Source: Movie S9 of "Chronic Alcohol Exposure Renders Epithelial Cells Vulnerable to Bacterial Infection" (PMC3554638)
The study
The authors grow Caco-2 human intestinal epithelial cells with 0.2% ethanol or 0.2% water daily for about two months, then study confluent monolayers, intact or scratch-wounded, with or without pathogenic bacteria.

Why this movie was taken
It belongs to the part testing what happens when ethanol is withdrawn. Three panels, left to right: Control (water-treated), EtOH (long-term ethanol), Recovery (long-term ethanol, then two weeks without ethanol). Each monolayer was scraped with a plastic pipette tip, leaving a cell-free gap, and infected with Salmonella typhimurium (strain 14028s; MOI 5 in the movie caption, 10 in the related figure legend). Transmitted light (DIC according to the methods), no fluorescent marker. One image every 15 min; printed clock (h:min:s) runs from 0 to about 45 h. Magnification is given as 200× in the caption but 100× in the wound-assay methods; no scale bar.

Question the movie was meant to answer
How do the wound edges and the cell-free area change over time during infection, and does this differ among the three treatments?

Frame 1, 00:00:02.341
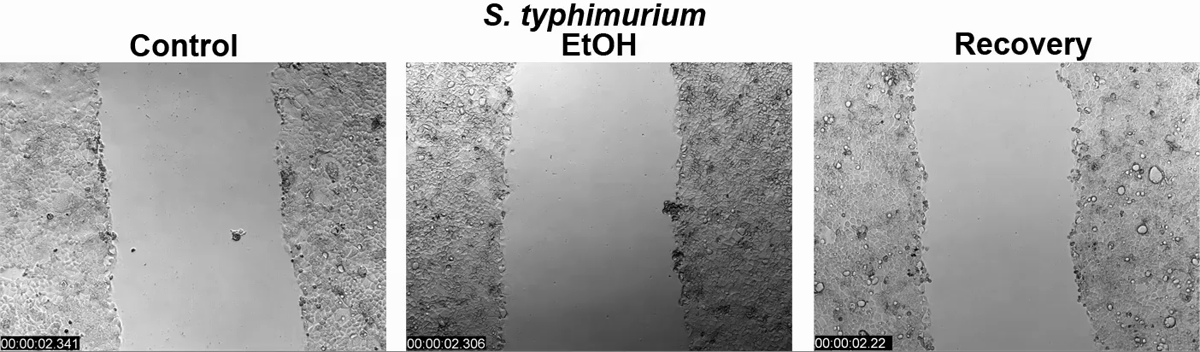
Caco-2 cells form a polarised, enterocyte-like sheet, held together by tight and adherens junctions and anchored to the substrate by integrins. When such a sheet is scraped, the edge cells normally flatten, extend Rac- and actin-driven lamellipodia and pull their neighbours forward while still joined to them; over days, division also supplies cells. Salmonella challenges this repair: in other work, its type III secretion effectors remodel host actin to force entry, disturb junctions and can kill cells. The experiment asks whether long ethanol exposure leaves the sheet less able to close, or even hold, its edge under infection, and whether two weeks without ethanol reverses that.

At time zero all three sheets are confluent up to a fresh, nearly straight wound. The Control edge carries rounded, dark or refractile cells, probably damaged or loosened by the tip, with a detached clump in the gap and no obvious broad lamellipodia, so migration has not visibly begun. The Recovery sheet contains many large, round, bright-rimmed structures, possibly vacuoles or fluid-filled domes. Its gap also starts somewhat narrower than Control's, so closure should be judged against each starting width. Bacteria cannot be identified at this scale, and no infection effect is evident yet.

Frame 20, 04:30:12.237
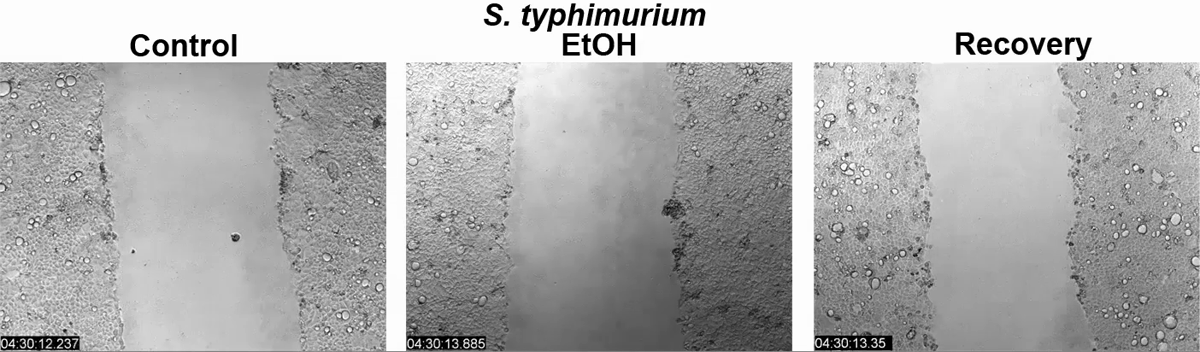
Over these first four and a half hours the sheets handle fluid more visibly than they migrate. Round, bright-rimmed compartments appear and enlarge, already clear by 1.5 h. In Recovery they keep accumulating and reach a cell diameter or more; in Control many small ones appear by 2–3 h, then some fuse or vanish while the larger ones remain; EtOH shows fewer. They may be swollen vacuoles or domes, fluid pockets that confluent epithelia hold beneath them (PMC10690596). The paper's uninfected Caco-2 sheets form such compartments too, so infection is not needed, although Salmonella-driven macropinocytosis could add to them.

The edges do start to repair, but barely. All three gaps narrow by about 3%, less than a cell at each margin, with a thin pale fringe spreading past the dark cells in places. In the uninfected companion movie, wounds narrow by about 10% in the same time, so infection has probably slowed the start. From about 3 h a faint, shifting mottling appears over all three gaps. The uninfected gaps, filmed and compressed the same way, stay smooth, so this is most likely bacteria multiplying and moving in the medium. No treatment difference in closure is evident.

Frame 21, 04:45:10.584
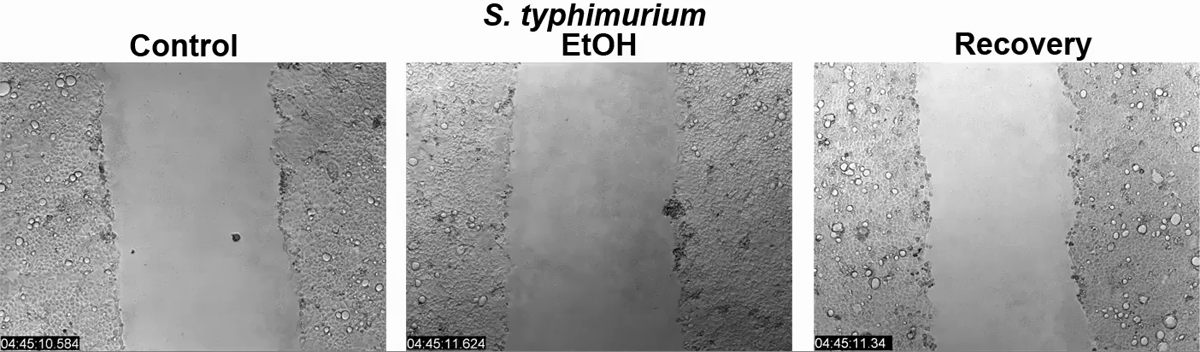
The three sheets hold their position over these 15 minutes. In EtOH, the same clusters of dark, rounded cells sit at the same points along the wound edge, and no lamellipodium or cell row has moved past them. The fluid-filled compartments just behind that edge also keep their number and approximate size, so any swelling is slow on this timescale. Control and Recovery likewise show no clear advance or retraction.

This stillness suggests that edge cells remain attached to one another and to the substrate, with no sudden infection-driven detachment. It does not exclude bacterial entry or actin remodelling inside cells, which this view cannot resolve. The EtOH gap darkens abruptly as a whole, probably an illumination change. The soft mottling is different: it changes from frame to frame over all three gaps and is absent from the uninfected companion gaps, so it still fits bacteria moving in the medium, though single bacteria are not resolved.

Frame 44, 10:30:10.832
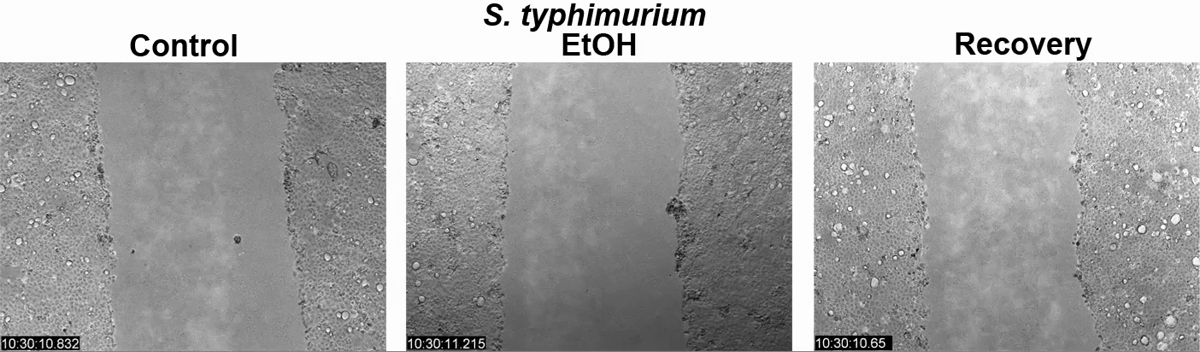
Repair reverses, and the sheets now lose ground. From about 5–6 h every margin draws back, fastest in Recovery before about 8 h. By 10:30 each Control and Recovery margin has given up roughly a cell diameter or slightly more, EtOH somewhat less, leaving the gaps about 4%, 6% and 3% wider than at the start. Edge cells are probably contracting, rounding or losing grip, and the pale fringes seen earlier are gone. In the uninfected companion movie wounds have narrowed by about a fifth at this time, so the reversal goes with infection, although the differences among treatments are too small to rank.

Nearly all the fluid-filled compartments present at 4:30 persist in all three sheets at about the same size, so cells there still hold fluid behind an intact boundary while the edge slips. The shifting mottling over the gaps becomes far stronger, as expected if bacteria keep multiplying in the medium. In Recovery, a few pale, hazy round bodies appear on the sheet and at its edge, possibly blebbing or extruding cells. That would fit infection damage, but nothing here proves it.

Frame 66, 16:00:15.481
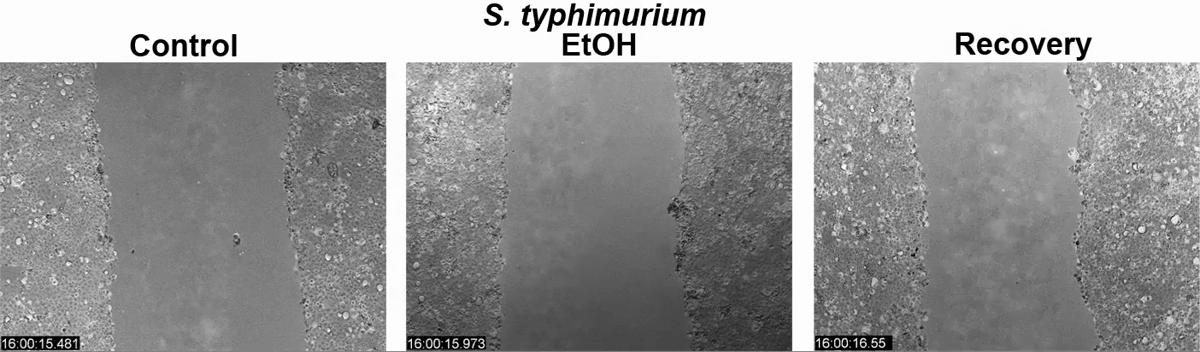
The damage now spreads from the wound edge into the sheets. From about 12 h cells across all three monolayers gradually lose their smooth, flat texture, and many small, pale, rounded bodies appear among them; such bodies more than double between 10:30 and 16:00 in every sheet. They are most numerous in Recovery, and the change is no stronger in EtOH than elsewhere. A darkening of the Recovery panel at 16:00 exaggerates its coarseness. These are probably cells rounding, blebbing or being extruded. In other work, Salmonella-infected colon epithelial cells begin dying about 12–18 h after infection, so the timing fits. Uninfected companion sheets stay flat at this age, which argues against simple ageing of the medium, although medium altered by bacterial growth could contribute.

In Recovery, one pale body at the wound edge swells until about 14 h, then becomes a cluster of small beads by 15–16 h, as a blebbing, fragmenting cell or clump would.

The wound edges nevertheless slow almost to a halt in every panel, each losing about half a cell or less, without lamellipodia. Cells are apparently deteriorating while still attached, so gap width alone understates the harm.

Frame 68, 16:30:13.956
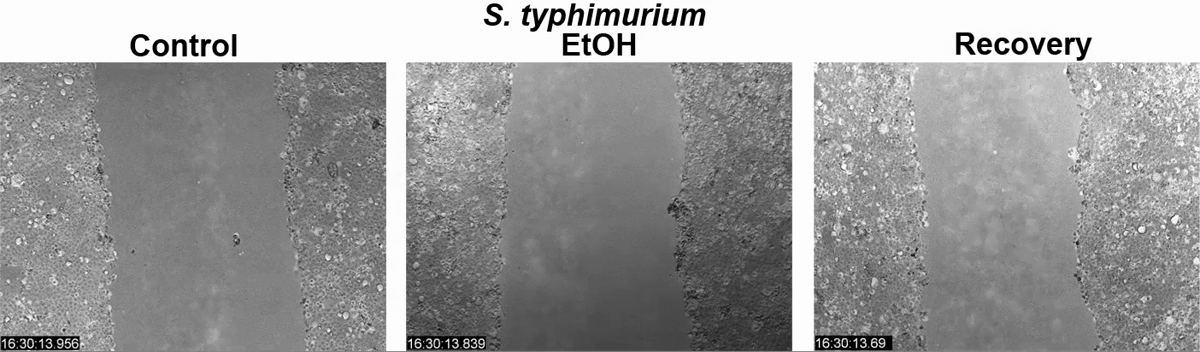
The three sheets stay much as they were over this half hour, damaged but still attached. The rounded bodies that appeared among the cells by 16 h remain at about the same number and places in Control, EtOH and Recovery. The coarser texture is therefore not a momentary focus flicker. The damage has been building gradually since about 12 h, so half an hour adds little, and it has not run on into wholesale detachment.

In Recovery, the beaded cluster at the wound edge keeps its shape and stays anchored beside the same dark cells. This fits a cell or clump that has finished fragmenting, with remnants still stuck to its neighbours or the substrate. No edge cell extends a lamellipodium or retracts, so residual adhesion probably holds the margins even where cells are failing. The mottling over the gaps still shifts between frames, as moving bacteria would make it, but it cannot give their numbers, and no treatment difference in closure emerges.

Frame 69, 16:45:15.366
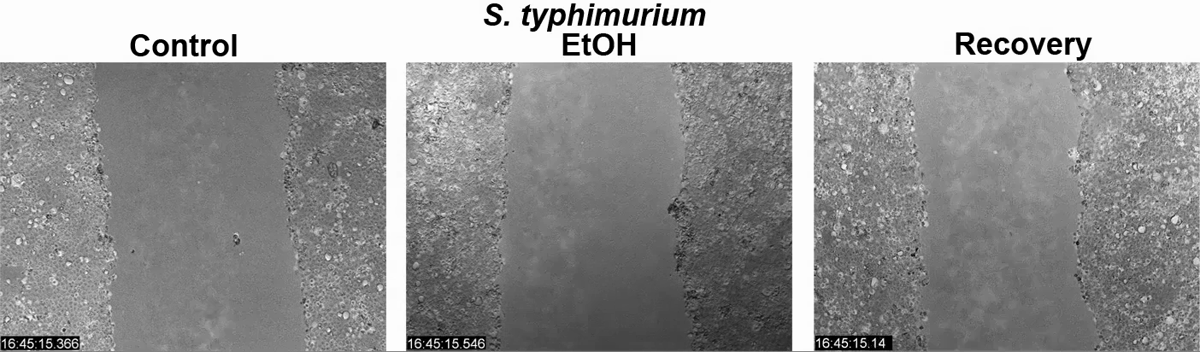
The three sheets did not visibly change over these 15 minutes: damaged cells stay in place and no margin advances or retracts. In Recovery, the beaded cluster at the wound edge keeps nearly the same arrangement beside its dark neighbours, and a pale crescent-shaped body inside the sheet also persists. Active blebs typically grow and retract within a minute or two, so beads this stable support the view that the cell or clump has finished fragmenting and its remnants are still stuck down.

An epithelial edge might creep only a few micrometres in 15 minutes, so this interval alone could hide slow migration. The better evidence for failed repair is the balance over nearly 17 h: these gaps are about 4–9% wider than at the start, whereas the uninfected companion wounds have narrowed by about a quarter. The edge cells probably keep enough adhesion to hold on but do not build the protrusions needed to move. The mottling over the gaps continues, again fitting bacteria in the medium, and no treatment difference emerges.

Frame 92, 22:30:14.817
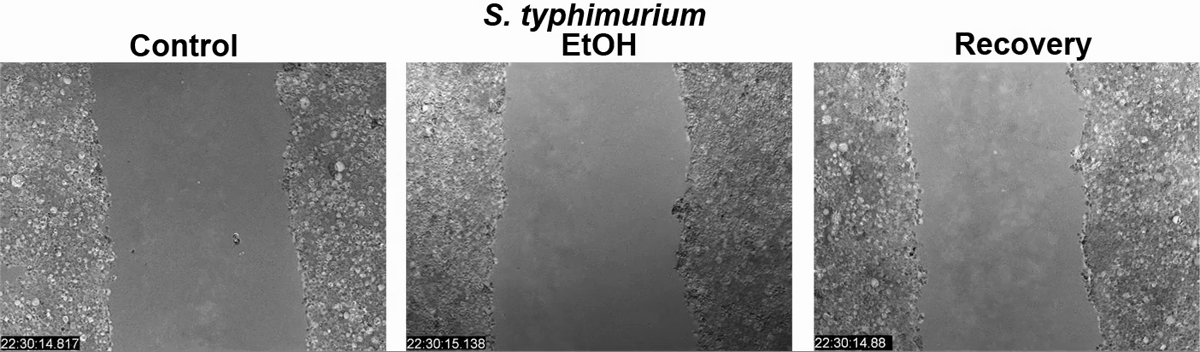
The sheets begin losing ground faster again, about equally in EtOH and Recovery. Between 16:45 and 22:30 both gaps widen by about 5–6%, roughly a cell at each margin, and Control's by about 2%. The most obvious local retreat is in Recovery, where the upper part of one margin creeps back slowly and then loses about a cell diameter between about 20:15 and 22:30. Specks on the bare substrate stay fixed while cells deeper in that sheet shift less than its edge, so edge cells are bunching toward the interior. In EtOH, cells well behind one margin move back nearly as far as the edge, so that sheet has begun to slide as a body.

Behind the margins, cells look rounder and more separate, like cobbles. This change is now steepest in Control, where from about 20 h rounded, bright-edged cells spread across areas that had stayed flat, although its margins move least. Cortical tension may be outcompeting weakening junctions and substrate adhesion. In other work, Salmonella effectors disturb both actin and junctions, and dying cells contract, so either is plausible. Uninfected companion wounds keep narrowing, so age alone does not explain the retreat.

No cell row detaches and no lamellipodium appears. The stillness seen at 16–17 h was a pause, not a stable endpoint.

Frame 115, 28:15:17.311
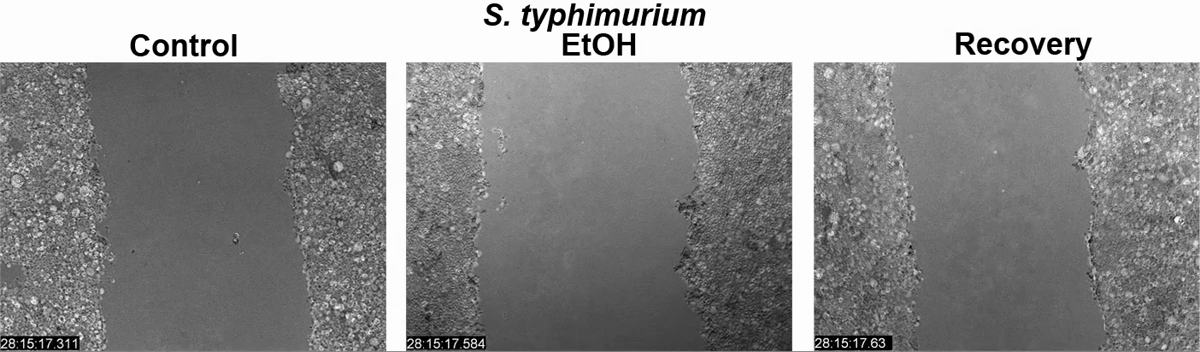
The EtOH sheet now gives way along one margin, which retreats slowly from about 24 h and then pulls back roughly one to two cell diameters more between 27:15 and 28:15. Cells ten or more rows behind that margin shift back almost as far over the same hour, so the visible sheet slides as a body rather than recoiling only at its edge. Small patches stay on the bare substrate near the former edge, so there, adhesion to the substrate outlasted attachment to neighbours. Tension from beyond the field probably pulls the sheet, and junctions tear where cells stay stuck.

Recovery loses ground more gradually, mainly along the upper part of one margin, leaving a small pale remnant from about 25 h. Control recedes about a cell on each side while rounded, bright-edged cells come to fill its sheet, and a smooth gap opens among cells far from its wound. Neither lamellipodia nor new edge cells replace what is lost.

Salmonella effectors or cell death could weaken grip and junctions this way. Uninfected companion wounds continue to narrow, so ageing alone is unlikely, though medium changed by bacterial growth is not excluded. EtOH shows the most abrupt loss, but relative to their starting widths the EtOH and Recovery gaps are now equally widened, by about a quarter, and Control's by about an eighth.

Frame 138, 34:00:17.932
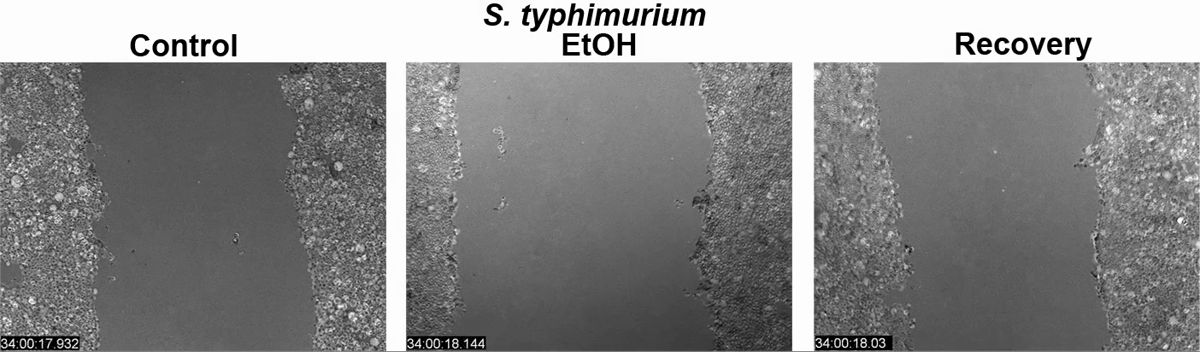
The EtOH sheet keeps pulling away, now on both sides of the wound. One margin draws back roughly four to five cell diameters and the opposite margin about half as far. Behind the leading margin, cells deep in the field move back as far as the edge and also about four cell diameters along the wound, so the sheet slides as a coherent body. Behind the other margin, cells farthest from the wound move less, so that side is also compacting. The retreat is steady. Fragments stranded earlier stay fixed on the substrate, and a new scrap is left beside the dark cell clump on the opposite margin. Cells therefore remain coupled to one another while substrate grip slips, with junctions tearing only where something stays stuck. A smooth hole also begins to open inside the EtOH sheet at the border of the field.

Recovery recedes too, by about two cells at one margin and one at the other, mainly along the upper parts. Its dark edge clumps lag, apparently still pinned to the substrate while neighbours withdraw. Control loses about a cell on each side. No lamellipodia appear anywhere.

Relative to the start the gaps are wider by about 47% in EtOH, 38% in Recovery and 18% in Control, which strengthens the case for greater fragility in EtOH with Recovery intermediate. But each treatment is one field, and the uninfected comparison, in which wounds narrow, comes from separate dishes.

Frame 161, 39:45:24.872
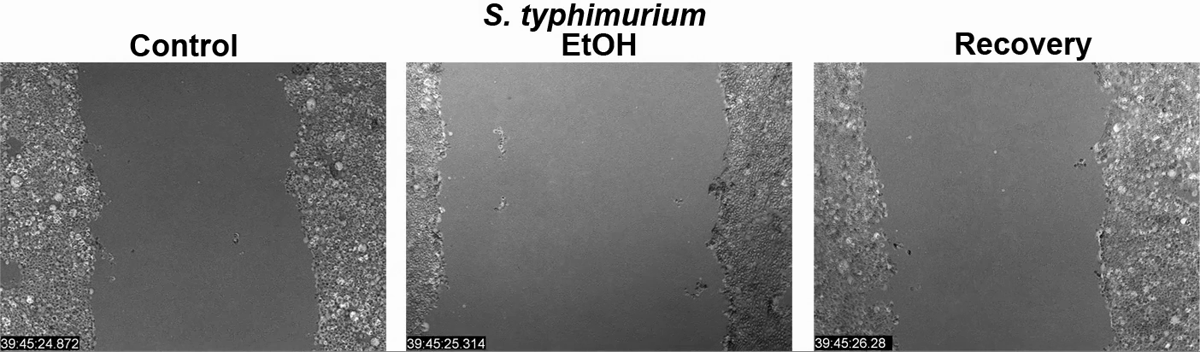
The EtOH sheet keeps contracting away from the wound, and the margin that lagged earlier has caught up. Both margins now withdraw about three to four cell diameters, with no sudden jump. Both sides also slide along the wound, by roughly three to four cells. The large dark clump moves back with its margin, so it is still coupled to the sheet, whereas a new group of fragments is left lower down, and a small scrap stays put as its neighbours retreat. Tension is probably still transmitted between cells while individual attachments, to the substrate or to neighbours, fail one by one. The hole inside this sheet widens and then travels with the moving cells.

One Recovery margin now retreats almost as fast, about three cells along its whole height, and cells behind it move back together with it; the opposite margin loses only about one. Its dark clumps show both outcomes of the contest between tension and grip: one piece is left on bare substrate, while another clump splits, one part staying fixed and the other following the sheet. Control loses less than a cell on each side.

No lamellipodia appear in any sheet. The order EtOH, Recovery, Control persists, consistent with partial recovery after withdrawal, though single fields cannot establish it.

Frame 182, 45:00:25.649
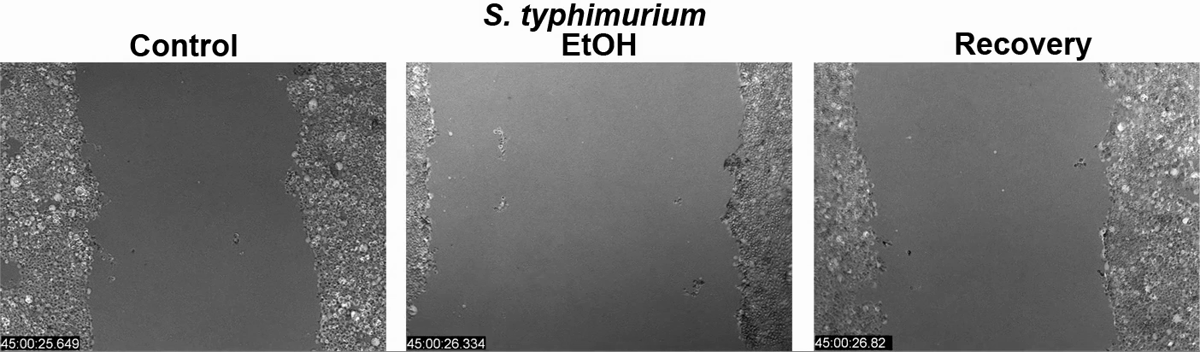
The EtOH sheet is still being pulled off its wound, and both sides continue to move as coherent bodies. On one side the dark edge clump and cells deep inside travel together, about three cell diameters back and nearly twice as far along the wound, fastest before about 42 h, while stranded fragments on the substrate stay fixed. Cells there remain mechanically coupled, so tension from outside the field probably drags the sheet as its substrate grip slips. The opposite margin recedes by two to three cells and also slides along the wound.

In Recovery, one margin withdraws by two to three cell diameters along its height, with most cells behind it following; the other loses about one, with interior cells shifting less, so cells near that edge are compacting or being lost. The part of the dark clump that I saw following the sheet keeps pace with it, so it is still tethered; the other stranded pieces stay fixed. Control loses less than half a cell on each side.

No lamellipodia appear, so at 45 h no wound has closed, whereas the uninfected companion wounds narrowed greatly. EtOH has lost most ground, Recovery less and Control least, consistent with partial recovery after withdrawal. Infection therefore probably drives the retreat, but one field each, filmed in separate dishes, leaves the ranking unproven.

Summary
Caco-2 cells hold a wound edge by balancing contractile tension against junctions and substrate grip, and close a gap only if edge cells protrude and crawl. Here protrusion began feebly: from 0 to about 5 h all gaps narrowed by about 3%, with thin fringes in places, while fluid-filled compartments swelled, most in Control and Recovery. From 5–6 h every margin slipped back by about a cell while mottling, probably multiplying bacteria, spread over the gaps. From about 12 h cells in all three sheets gradually became rounded and coarse-textured, probably damaged or dying, yet the edges almost held; Control's rounding was steepest from 20 h. From about 17–20 h tension began to win, in EtOH and Recovery alike. An EtOH sheet then slid off as a coherent body, jumping at 27:15–28:15 and leaving fragments, and both EtOH margins retreated until 45 h. Recovery receded gradually and Control least. In the paper's uninfected companion movie the same three treatments narrow their wounds, so infection, through effectors, cell death or medium changed by bacterial growth, is the likely driver.

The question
The movie answers this largely. No wound closed; every cell-free area shrank slightly, then grew. Comparing 00:00 with 45:00 over the whole visible edge, the gap widened by about one-quarter in Control, four-fifths in EtOH and two-thirds in Recovery, each relative to its own starting width. At 10:30 and 16:45 the treatments could not be ranked; at 28:15 EtOH and Recovery were equally widened, by a quarter, twice Control's loss; EtOH pulled ahead of Recovery only afterwards. This fits ethanol making infected sheets less able to hold their edges, with modest protection after withdrawal. One field per treatment, unequal starting gaps and an uninfected comparison from separate dishes leave the ranking unproven.

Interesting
First, cell damage and retraction come apart. By 28:15 Control looks at least as rounded and coarse as EtOH, yet keeps its margins, while EtOH cells far behind the edge travel with it and along the wound. Ethanol may therefore weaken substrate grip or raise tension rather than simply increase death, with cell–cell coupling surviving. Confidence is moderate; test with death dyes, E-cadherin and integrin staining, traction microscopy and myosin inhibition.

Second, fluid compartments swell within the first hours, with fewer in EtOH, and nearly all those present at 4:30 persist at 10:30, while the edges are already slipping. They could be domes, which would report ion transport and a tight barrier, or vacuoles. Uninfected sheets form them too and go on enlarging them for much longer. Their identity is uncertain; test with confocal z-stacks, fluid-phase dextran and electrical resistance.

Third, smooth patches appear inside sheets far from the wound: in Control one is present by 10:30, another opens by about 27 h and a third by about 42 h, and in EtOH one opens at about 32–34 h. They may be holes where cells were lost, so infection could breach the sheet without a wound edge. Confidence is low, since they lie at or near the field's border; test with wider fields, membrane dyes and labelled bacteria.

